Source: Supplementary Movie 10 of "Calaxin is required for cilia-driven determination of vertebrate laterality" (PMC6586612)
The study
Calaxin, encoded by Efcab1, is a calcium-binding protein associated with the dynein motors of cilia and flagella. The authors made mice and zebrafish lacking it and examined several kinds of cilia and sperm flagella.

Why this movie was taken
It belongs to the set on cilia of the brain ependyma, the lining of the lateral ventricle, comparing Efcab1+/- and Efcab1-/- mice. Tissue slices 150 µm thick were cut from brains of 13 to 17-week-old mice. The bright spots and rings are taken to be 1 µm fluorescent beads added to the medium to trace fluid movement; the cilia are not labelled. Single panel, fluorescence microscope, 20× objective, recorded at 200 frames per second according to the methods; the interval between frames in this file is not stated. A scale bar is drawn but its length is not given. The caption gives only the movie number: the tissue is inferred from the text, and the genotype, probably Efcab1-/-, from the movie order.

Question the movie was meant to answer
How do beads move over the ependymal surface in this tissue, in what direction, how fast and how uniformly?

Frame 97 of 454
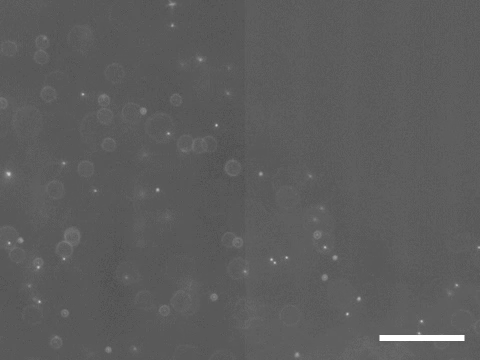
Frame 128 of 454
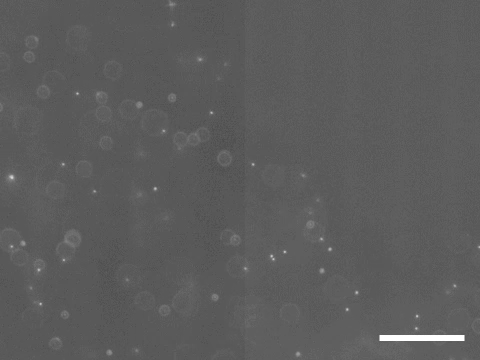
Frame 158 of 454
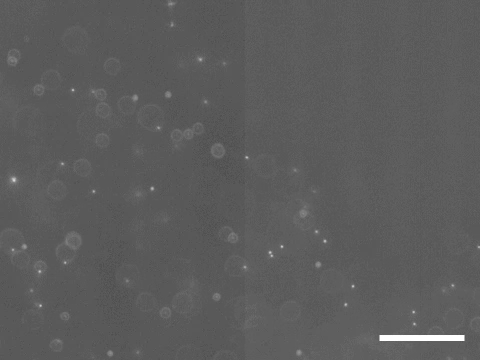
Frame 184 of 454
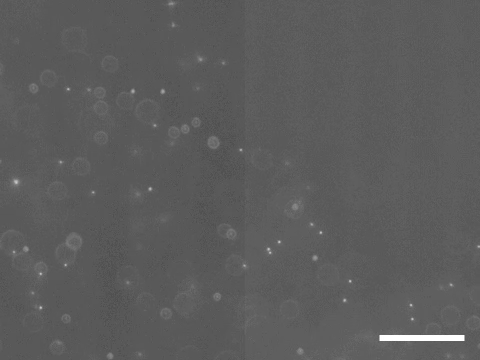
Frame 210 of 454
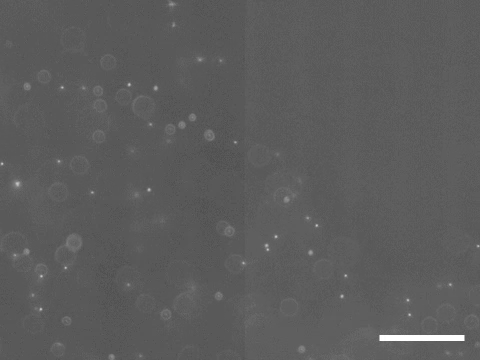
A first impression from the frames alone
Opposite depth movement in neighbouring lanes: a possible helical or rolling flow, not just a tilted wall. Seen: in the wall stream, most beads go from ring to disc to point, and several then become a diffuse blob (the row of rings in frames 97-287; the bead sharpening in frames 261-335; the leading sharp bead fading in frames 246-298). The trio on the fluid side does the reverse. It is sharp at 97-184 and becomes discs by about 310-454, and a neighbouring disc widens to a ring over 184-454. Slow rings elsewhere keep their size, so global focus drift is unlikely. Inference: if rings and diffuse blobs mark opposite sides of focus, the wall layer moves one way in depth while fluid slightly farther in moves the other way. A simple tilt of the wall would give one sign, so opposite signs suggest a secondary roll along the wall stream. This is stronger than the notes' 'depth component'. Chamber geometry could produce the roll, or the ciliary stroke could have a component out of the image plane.

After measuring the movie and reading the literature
Beads in neighbouring lanes move oppositely in depth
In one stretch of a brain-ventricle slice, beads near the wall drift one way in depth while several beads slightly farther out drift the other way; the flow is locally three-dimensional, but a corkscrew was not shown and the probable control movie has a similar pattern.

The cause of this pattern cannot be tested here: there is no bead z-stack, wall shape, chamber height or stroke direction. What can be tested is whether neighbouring beads move oppositely in depth, and in one stretch they do.

I tracked 137 beads. In the wall stream, individual beads pass from ring to disc to point and then to a diffuse blob. A bead that crosses from one to the other shows that ring and blob lie on opposite sides of focus. Farther out, two of the trio swell into discs, half-maximum radius 1.7 to 2.7 and 2.4 to 3.4 pixels; the third barely changes. Stuck and slow beads show no shared change, so focus drift does not explain it.

In the lower stretch, near the wall, 5 of 8 tracks move toward the blob side and none moves the other way. Farther out, 5 of 9 move the other way, 3 are flat and 1 follows the wall stream. A single tilt would give beads travelling in the same image direction one sign, so tilt alone is insufficient. Depth speed rises with wall distance even near focus (CI 0.00007-0.00060), but not significantly among outer beads alone.

The helical roll is not established, and several results speak against a continuous one. In the upper stretch 0 of 13 outer tracks rise and 8 descend. Over the whole stream only 3 of 21 outer tracks rise. The reader's neighbouring disc first moves with the stream, then reverses, and lies nearer the wall than the trio. Another bead rises and then descends. Lateral velocity does not change reliably with depth, as a roll would require. Depth position also matters: beads on opposite sides of focus converge in places.

Movie 9, probably the heterozygote, has a similar pattern in its upper part: near the wall 11 tracks shrink and 2 grow, farther out 2 shrink and 13 grow. Over the whole field the far tracks split 15 to 14. Loss of calaxin is therefore probably not needed. Movies 11 and 12 cannot test it.

I favour, as inference, recirculation shaped by a curved cut wall in a thin sealed chamber. An out-of-plane stroke could do the same.

The paper's figure for this experiment, Fig 3, shows planar tracks and scalar speeds. The nearest opened paper describes curved local flows over the ventricular wall; what remains new is signed depth motion beside a cut edge. The practical point is modest: planar speeds from such slices sample a flow whose depth component changes with place.

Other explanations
A. Sustained helical roll along the stream from sideways ciliary stroke: about 15%. For: opposite signs with distance in the lower stretch and part of movie 9. Against: 0 of 13 outer tracks rise in the upper stretch; lateral velocity does not vary reliably with depth (slope -0.0027, CI -0.0061 to +0.0013); beads 30 and 48 reverse sign along their path; no bead completes a turn.
B. One tilted wall or tilted plane of swirl as the whole cause: under 5%. Against: beads moving the same way in the image have opposite depth motion. Partly for: in the middle stretch depth speed does follow in-plane speed (slope -0.054, CI -0.099 to -0.002), but not over the full stream (CI -0.076 to 0.043). Tilt probably contributes to the common downward motion.
C. Fluid converging in depth on the stream's mid-plane: about 20% as a contributor. For: depth speed falls with z over all lanes (-0.0021, CI -0.0040 to -0.0009); near x 247, y 180 ring-side bead 46 and halo-side bead 47 both approach focus. Against as sole cause: the trio leaves focus, and the distance effect remains near focus, where the z term is nil.
D. Focus drift, bleaching or settling: under 3%. Opposite simultaneous changes and steady stuck beads speak against these.
E. Discs ambiguous in sign: under 7%. The profile series is asymmetric; radius-2 discs are the weakest step. No z-stack exists to test it.
Contributors overlap, so figures need not sum to 100.

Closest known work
Nearest opened: PMC11870595, live lateral-ventricle explants with 1 um beads, local microflows with curved paths off the mainstream. Same tissue and tracer; passages read concern paths over the wall. Left as new: signed depth motion of individual beads beside a cut ependymal edge.
PMC5510807 (opened): beads along nasal ciliated edges; straight tracks selected, transverse component small. Same edge geometry, no depth.
PMC12779159 (opened): simulated cilia carpets, tracers moving up and down at once, coherent swirls. Same kind of 3D flow, in a model of airway.
PMC4980428 (opened): modelled 3D flow in Kupffer's vesicle set by cilia tilt and position. Different organ.
PMC10442439 (opened): explant ependymal flow; no depth-resolved counterflow in passages read.
PMC8187229 (opened): model ciliate, oblique beating and helical swimming. Different system.
PMC4557086 (abstract only): ring size gives bead depth; the method is known.
Searches: checks, open-access titles and abstracts only.

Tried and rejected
A fixed sign per lane: rejected, since beads 30 and 48 reverse along their tracks and 0 of 13 outer tracks rise in the upper stretch. Pure tilt (depth speed proportional to in-plane speed): no stable relation over the full stream, though one in the middle stretch. Lateral velocity against depth, the signature of a roll: not significant. Whole-field test in movie 9: weak. Frame-by-frame profile matching gave spurious sign flips and was replaced by path-constrained matching. A check failed with a syntax error, rerun as a check. Segment p values in a check are not independent; track-level values in a check are preferred. Y limits in movie 9 were chosen after seeing the map, so all four are in a check. Not run: sensitivity to the hand-drawn wall line.

